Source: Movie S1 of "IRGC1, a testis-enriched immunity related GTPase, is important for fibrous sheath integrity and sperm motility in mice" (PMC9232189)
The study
Irgc1 belongs to the immunity-related GTPase family, but its function was unknown and its expression had been reported to be restricted to the testis. The authors delete it in mice with CRISPR/Cas9 and examine male fertility and spermatozoa.

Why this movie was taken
It is the control half of a pair, the other movie showing spermatozoa from a knockout male. The printed label is "Ctrl"; the supplement gives the male as Irgc1 heterozygous, a genotype the authors use as control. Spermatozoa from the cauda epididymis were incubated for 10 min in TYH medium, a capacitation medium, and filmed with an Olympus BX-53 microscope and a high-speed camera. Single panel, greyscale; no fluorescent marker is mentioned. Recorded at 50 frames per second and played at 25 (half speed). The file has 620 frames. No clock or scale bar is visible in the frames supplied.

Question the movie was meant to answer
After 10 min in this medium, do spermatozoa from a control male move, how many of them, and in what way?

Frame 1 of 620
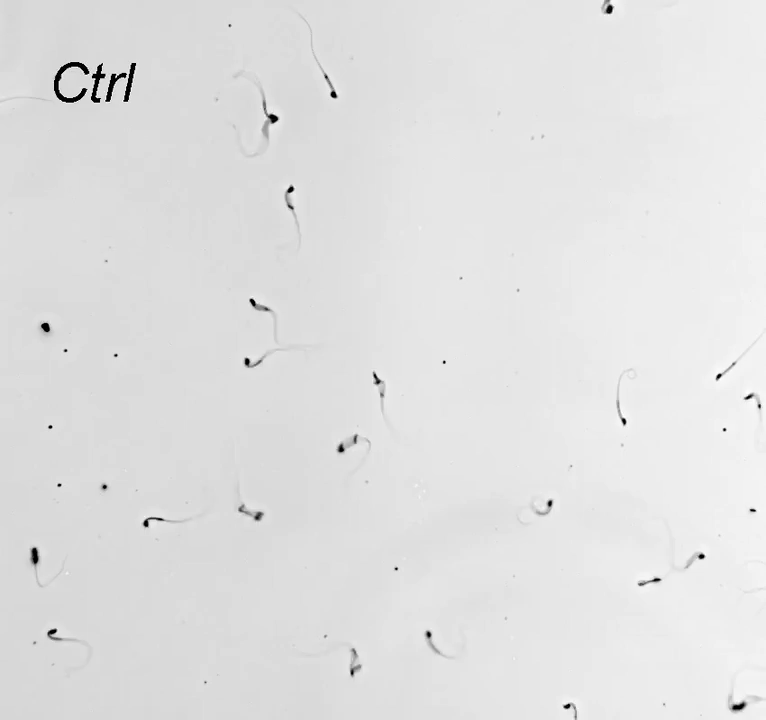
These are mature mouse spermatozoa, each with a compact head carrying the paternal DNA and a single flagellum. Known from other work, mitochondria wrap the flagellum's midpiece, glycolytic enzymes line the longer principal piece, and dynein motors slide the axoneme's microtubules to bend it. Sperm stored in the cauda epididymis are largely quiescent. In a capacitation medium such as TYH, bicarbonate raises cAMP and activates PKA, which starts vigorous beating, while calcium entry through CatSper supports the later deep, asymmetric beat called hyperactivation. Ten minutes should therefore show mostly activated motility, with hyperactivation normally taking longer. The movie sets the control baseline: how many cells beat, and whether beating carries them forward, against which sperm lacking Irgc1 can be judged.

Here roughly twenty sperm lie scattered, mostly as single cells, although two pairs have tails that cross or touch. Their flagella hold different shapes, from nearly straight to strongly curved, as expected of unsynchronised cells caught at different beat phases. Several midpieces look smeared or doubled while tails fade distally, which suggests movement during capture, though frame blending or defocus could contribute. A few crisp, straight or tip-curled tails may belong to slow or immotile cells. A single frame cannot establish swimming.

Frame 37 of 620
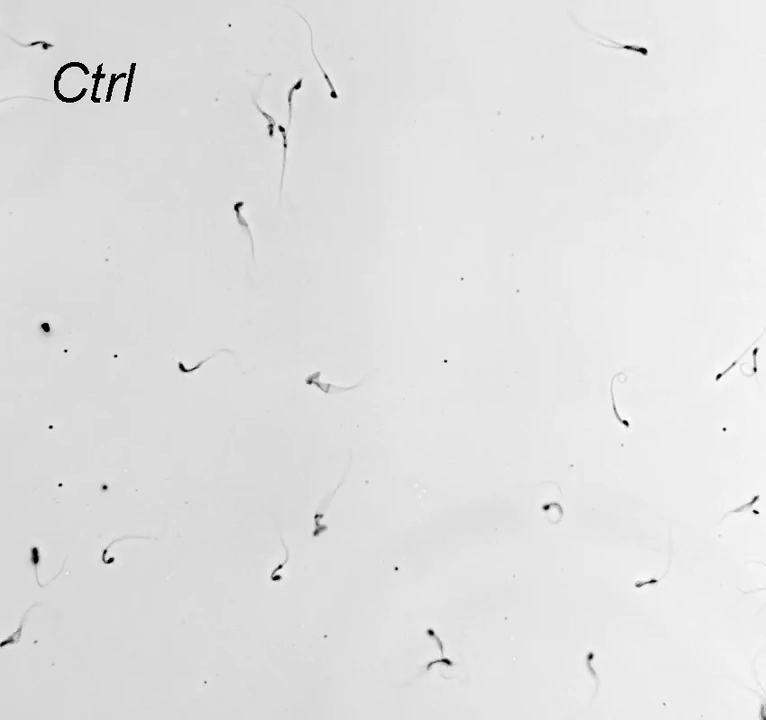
Most of these control sperm are actively swimming: their flagella pass bends tailward, and the resulting thrust drives the cells head-first. Over probably about 0.36 s (if every second frame is a repeat), many advance roughly half to one body length in different directions while immotile cells and debris stay put, so flow is not carrying them. Roughly fifteen sperm progress, with heads swinging and midpieces bending to alternate sides, as expected if dynein activity switches between sides of the axoneme.

About three beat without progressing: one curls and turns on the spot, and two flex with the head held in place, probably stuck to the glass. About five hardly move, including the straight-tailed and tip-curled cells suspected earlier. The crossed tails noted at the start were passing contacts, since the motile partners swam apart. Some anterior bends are deep, but continued progression fits activated motility; hyperactivation cannot be judged from so short an interval.

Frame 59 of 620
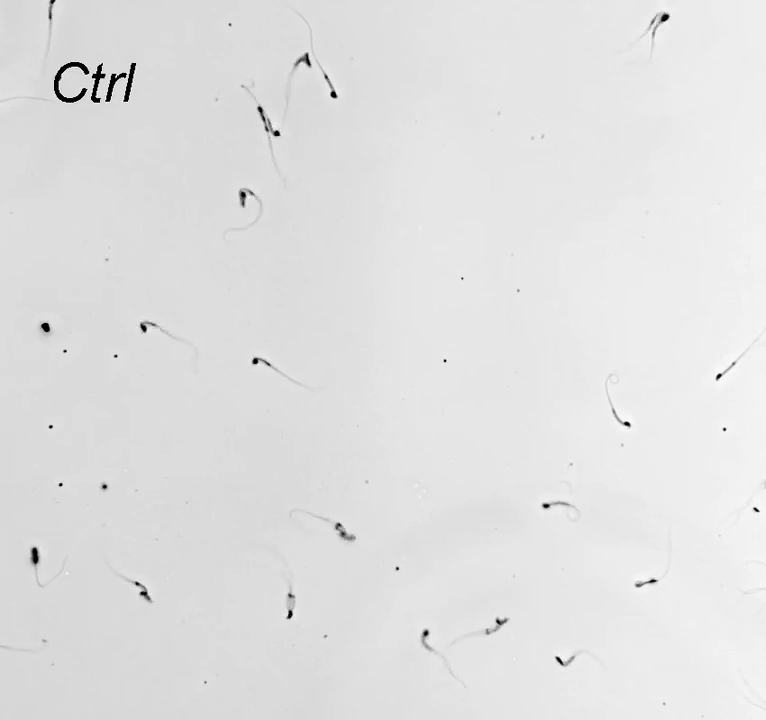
The motile control sperm keep converting flagellar bending into forward swimming, but thrust is steering as well as propelling them. Over probably about 0.22 s, several travel roughly half a body length, and others leave the field. In one left-swimming cell the midpiece bends to one side and then the other within a few frames while the head advances, consistent with dynein activity alternating across the axoneme. Several others swing onto new headings, so paths are not straight; larger bends on one side may steer them.

A beating flagellum does not always move its cell. One sperm sweeps its tail widely about a nearly fixed head, most simply explained by the head adhering to the glass, and another bends deeply with almost no net advance. The curled cell stays in place and then partly opens its loop, so its axoneme still works. Two sperm facing opposite ways slide alongside each other. The straight-tailed cells stay still. Deep bends in progressing cells still do not establish hyperactivation.

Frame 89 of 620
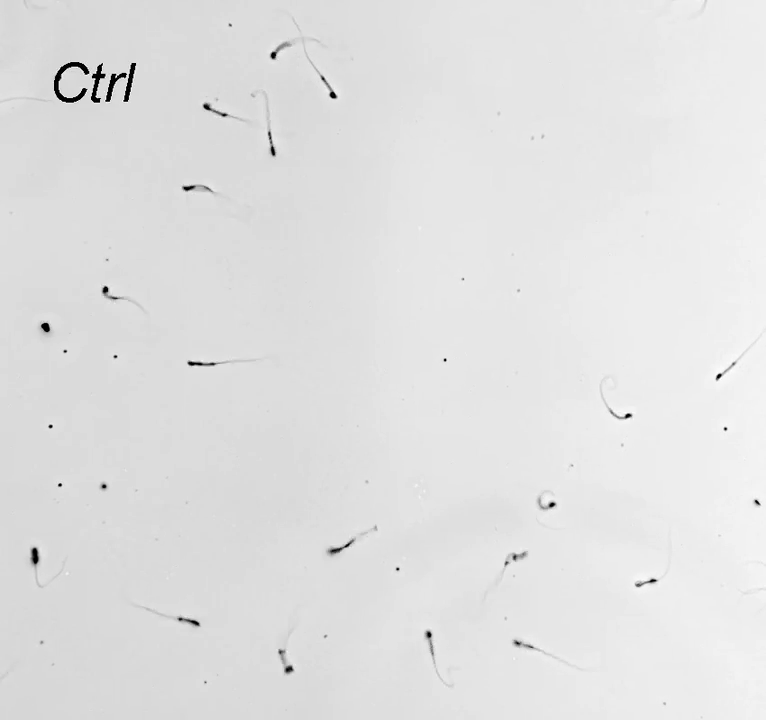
Control sperm are now turning as well as cruising, and a deep bend near the head appears to supply the turn. Over probably about 0.3 s, a cell low in the field folds at its front half, swings its head round to almost the opposite heading and moves off. A hooked cell likewise unfolds and swims away, so deep bending here is transient. Known from other work, hyperactivation would need such bends to recur beat after beat.

Two parallel swimmers return to similar shapes after probably about 0.2 s, suggesting roughly 5 beats per second, tentatively because few phases are sampled. The two sperm sliding past each other have separated, so they were not agglutinated.

A nearly quiescent sperm now switches on. The tip-curled cell, almost still until now, starts swinging its head and midpiece strongly late in this interval, probably about 0.8 s into the movie, without travelling. Its axoneme was therefore able to beat all along; what released it, a signal inside the cell or loosening from the glass, is not visible. The tethered cell still sweeps its tail around a fixed head, the curled cell tightens its loop again, and the straight-tailed cells remain still.

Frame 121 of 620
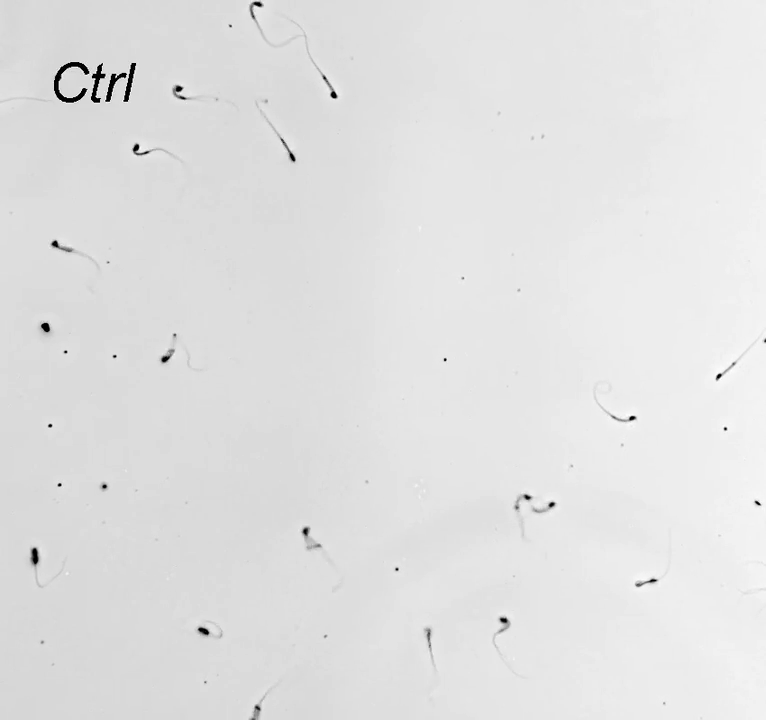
The control sperm now show deep bends recurring on successive beats, yet several cells still make steady headway. Over probably about 0.32 s, two sperm in the upper left travel roughly two-thirds of a body length on similar headings. One of them hooks its midpiece to the same side twice, probably 0.16 s apart, and straightens in between. Its neighbours recur similarly, suggesting 5-6 beats per second, close to the earlier estimate. Recurring bends alone are therefore not enough to show hyperactivation here.

Where folding is stronger, progress falls: one cell loops its tail and swings its head round to reverse, and two others fold deeply while turning and advance little. Asymmetric dynein activity may cause this.

Another sperm swings its head while its curled tail tip barely moves, so the tip may be dragging on the glass or held by it. One swimmer reaches the curled cell, but contact cannot be told from overlap. The straight-tailed cells remain still.

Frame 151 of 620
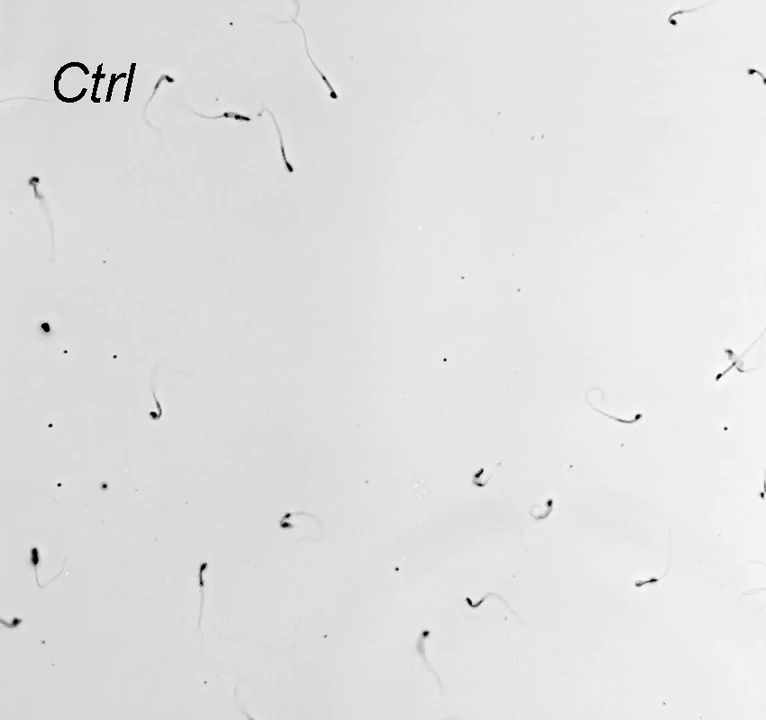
The control sperm keep changing course, and the direction of a deep bend near the head sets the direction of the turn. Over probably about 0.3 s, one sperm in the upper left coils almost into a ring, reverses its heading and straightens out. Its neighbour hooks, extends and swims off at roughly a right angle to its old path. Both turn clockwise, but a cell low in the field swings the opposite way, so no common current is turning them. Dynein activity biased to one side of each axoneme probably does; which side we see also depends on how the cell has rolled. In other mouse sperm, a cell showing one flat side of its head circles one way and reverses its turning when it rolls over [PMC4354980].

The curled cell closes and reopens its loop at intervals of probably about 0.12 s, somewhat faster than the swimmers' 0.16-0.2 s, so it has an active beat without useful thrust. The swimmer that reached it has moved away, so they were not stuck together. Another now crosses a straight-tailed cell, which stays still. New swimmers enter as others leave.

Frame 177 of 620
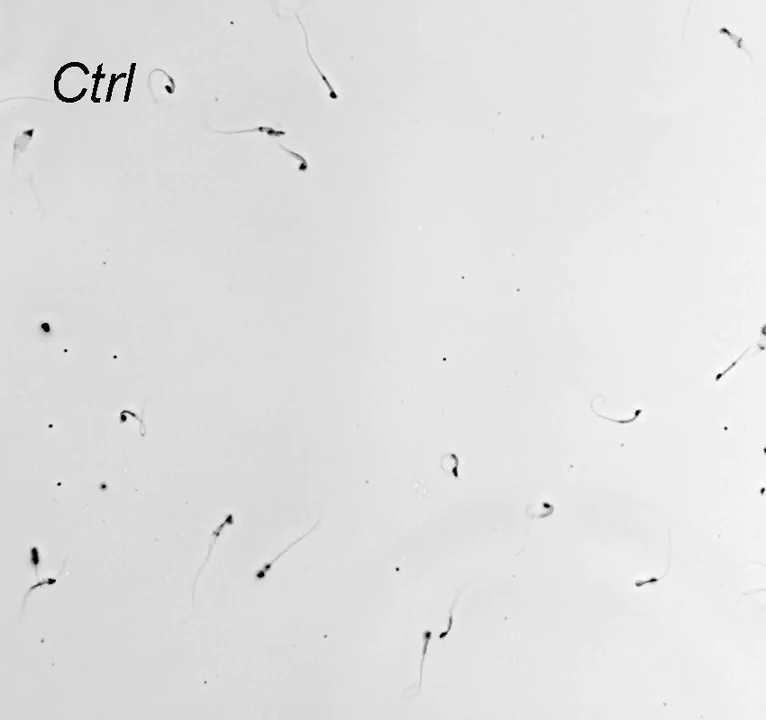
The control sperm now split visibly between cells that turn repeated bending into travel and cells that fold on the spot. Over probably about 0.26 s, one low in the field folds its midpiece to the same side twice, probably 0.18 s apart, yet advances about half a body length, consistent with the rhythm of 5-6 beats per second. In contrast, the upper-left cell that had just turned off at a right angle hooks, straightens and coils into a ring with almost no net advance, while the neighbour that coiled earlier now stays mostly extended. Such recurrent deep folding resembles hyperactivation, but two or three cycles cannot separate it from a turn or a hold on the glass.

Behaviour also switches within a cell: one extends and advances, then bends deeply and swings its head round. Probably dynein asymmetry varies between beats.

The swimmer crossing a straight-tailed cell has pulled away, so they were not bound. Another passes over the bent tail of a motionless sperm, which does not respond. The tethered and curled cells keep beating in place.

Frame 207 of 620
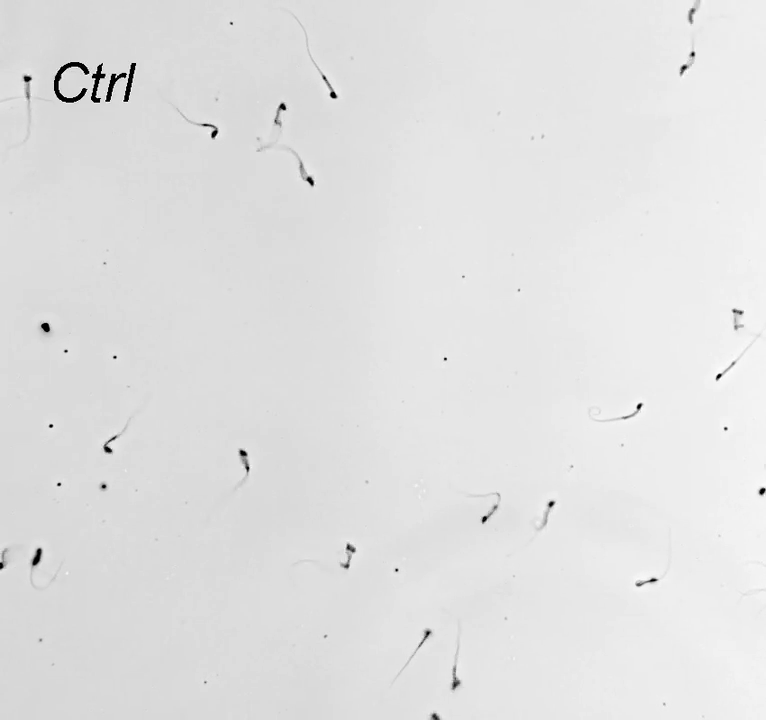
The control sperm now show coiling and folding working as a fast steering phase, followed by renewed swimming. Over probably about 0.3 s, the cell that had been coiling on the spot in the upper left opens out and advances about half a body length, so it was not stuck; its repeated folding looks more like turning than sustained hyperactivation. A second ringed cell, near mid-field, also uncoils and swims off.

One lower-field sperm folds at the midpiece and nearly reverses its heading counterclockwise within probably 0.1 s, then travels almost a body length. A neighbour swings the same way through about a right angle, but the uncoiled mid-field cell bends round clockwise, so turning has no common direction. Presumably dynein activity briefly favours one side of each axoneme, seen in either orientation. Another hooks to the same side twice, probably 0.15 s apart, yet progresses about two-thirds of a body length.

A swimmer presses its beating head and midpiece against the motionless bent-tailed sperm, swings that cell's head through about 20 degrees and then leaves. Here cells really touch, or nearly so, and the thrust moves a neighbour without binding it. The tethered and curled cells keep beating in place, the tip-held sperm still swings its head, and straight-tailed cells remain still.

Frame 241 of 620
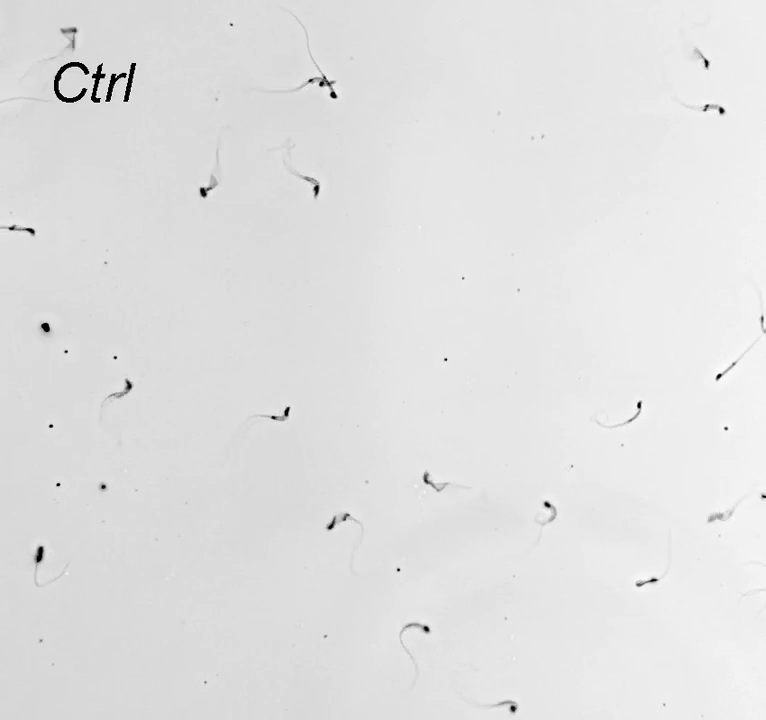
The control sperm now turn through successive beats in the same direction, so the asymmetry probably persists for more than one stroke. Over probably about 0.34 s, a cell at mid-left loops its flagellum twice, probably 0.17 s apart, and its heading swings clockwise through about half a turn. It gains only about half a body length, whereas gentler benders advance a similar distance while curving through roughly a right angle.

Four other left-side cells also turn clockwise, while one at lower middle reverses counterclockwise as its neighbour reverses clockwise. A shared current is therefore unlikely. Each axoneme's bias, viewed from either face, fits better, although swimming close to glass can also curve paths. In other work, calcium increases beat asymmetry; nothing here reports calcium.

One swimmer now crosses a motionless sperm, which does not respond. The tethered cell sweeps its tail and the curled cell keeps looping in place, while straight-tailed cells stay still. Sustained hyperactivation remains unproven.

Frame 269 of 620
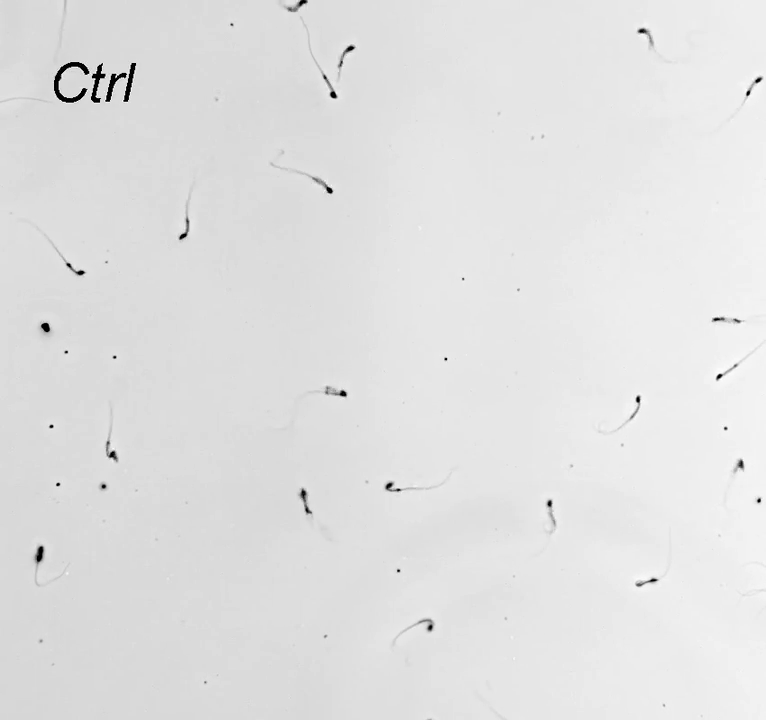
The control sperm show again that a deep fold redirects a cell and that travel resumes mainly as the fold opens. Over probably about 0.28 s, the mid-left cell hooks, coils and swings clockwise from heading up to heading down. Its head then lunges most of a body length while the tail straightens, and pauses as the next hook forms. Part of that lunge is unfolding, so head displacement overstates propulsion. Its neighbour bends less deeply and advances about two-thirds of a body length on a nearly steady heading.

A right-side cell also uncoils facing a new way. In the upper right, one cell turns clockwise while its neighbour veers counterclockwise, again arguing against a shared current and fitting beat asymmetry particular to each cell.

The swimmer crossing the motionless sperm has pulled away, so they were not bound. The curled and tip-curled cells keep flexing in place, the tethered cell keeps sweeping its tail, and the straight-tailed cells stay still. Intermittent folding still does not establish sustained hyperactivation.

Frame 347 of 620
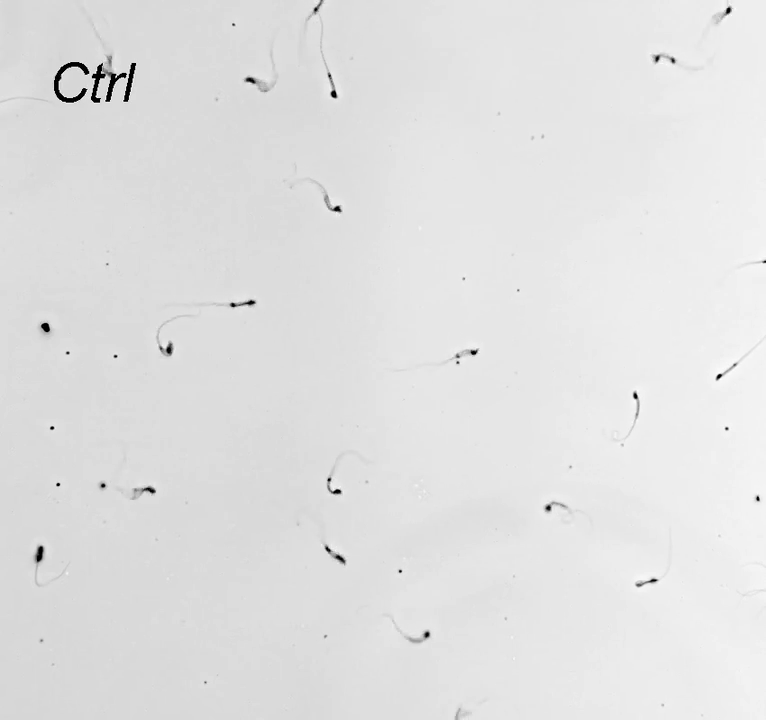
Over probably about 0.78 s, the control sperm show that progress depends on how far successive bends offset one another. At mid-left, one cell alternately hooks and straightens yet keeps its heading, covering nearly two body lengths; a mid-field swimmer holds its course for about one and a half. Two cells just below instead fold and loop counterclockwise, gaining only about half to three-quarters of a body length. Presumably opposite bends nearly cancel in the first pair and one side dominates in the second, without proving hyperactivation. Dynein asymmetry itself may differ, or the straight swimmers may roll at each beat and the loopers may not, as in other mouse sperm [PMC4354980].

The steady cell's path crosses a downward swimmer's, their tails overlap, and both continue, so any contact neither binds nor redirects them. The mid-field swimmer passes a particle that shifts while others barely move, suggesting a local push or stirring.

The tip-held sperm's curled tip creeps forward about a quarter body length, so it is not firmly stuck. The curled and tethered cells still beat in place; the straight-tailed cells remain still.

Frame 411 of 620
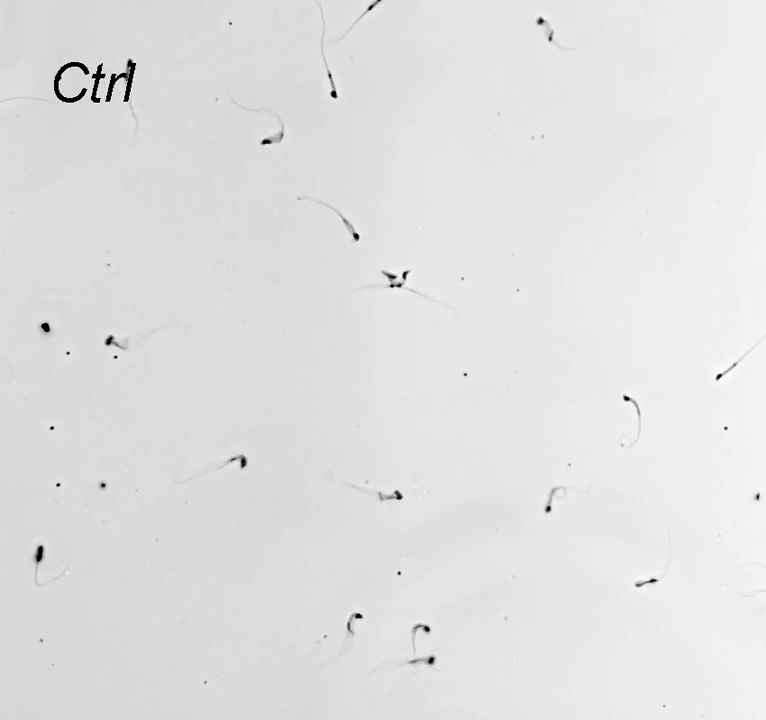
The control sperm show that steady swimming and sharp turning are states one cell can switch between. Over probably about 0.64 s, the mid-field swimmer that had held its course coils into a ring and sets off almost the opposite way within probably 0.2 s; presumably its near-balanced dynein activity became briefly one-sided. A cell low in the field likewise coils and reverses. The steady mid-left cell still advances well over a body length, while its neighbour loops counterclockwise through most of a full turn with little net gain. A cell below them folds, then extends and covers about a body length.

The nudged particle moves backward relative to the departing mid-field swimmer while others barely shift, fitting fluid pushed by its tail.

The mid-field and mid-left swimmers now meet head to head, but contact cannot be told from overlap. A newcomer passes beside the tethered cell, which keeps sweeping its tail. The curled cell opens in place, and straight-tailed cells stay still. Sustained hyperactivation remains unproven.

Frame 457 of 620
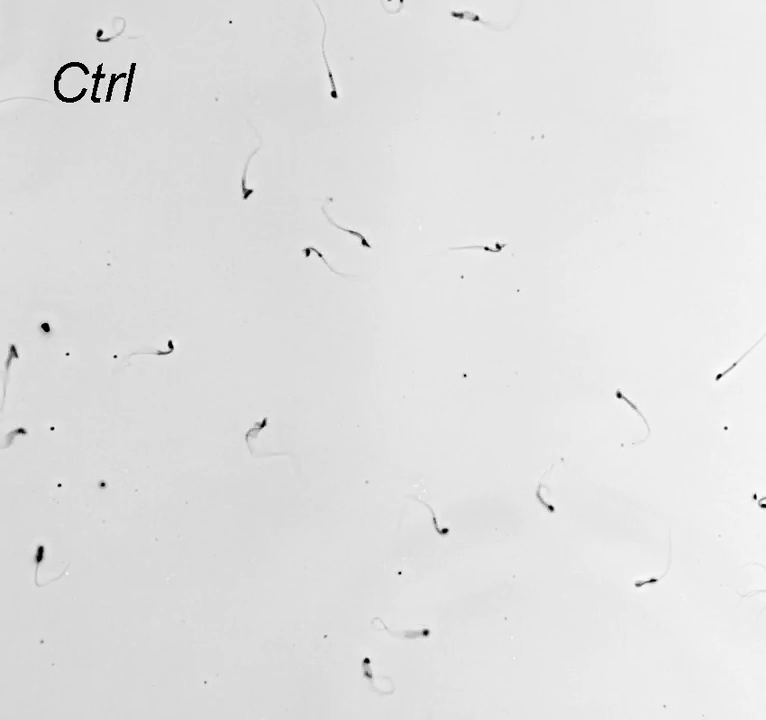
The control sperm show that close encounters need not disturb their swimming. Over probably about 0.46 s, the two cells that had met head to head slide past each other, keep opposite headings and draw their overlapping tails apart, each covering about three-quarters to one body length. They therefore neither bound nor deflected each other, although contact itself remains unproven.

Turning arises without such a meeting. The mid-left cell that had just covered about a body length extends straight, then folds within probably 0.08 s and veers counterclockwise, while its neighbour above swings through about half a turn in the same sense. A lower cell coils, heads down, then folds and faces up again, gaining less than half a body length. These switches fit transiently one-sided dynein activity, though a cell that skips a roll would also turn. Beside it the tethered cell keeps bending and pivots about its fixed head.

The tip-held cell creeps forward slightly, the tip-curled cell keeps turning slowly counterclockwise near its starting place, the curled cell still beats in place, and the straight-tailed cells remain still.

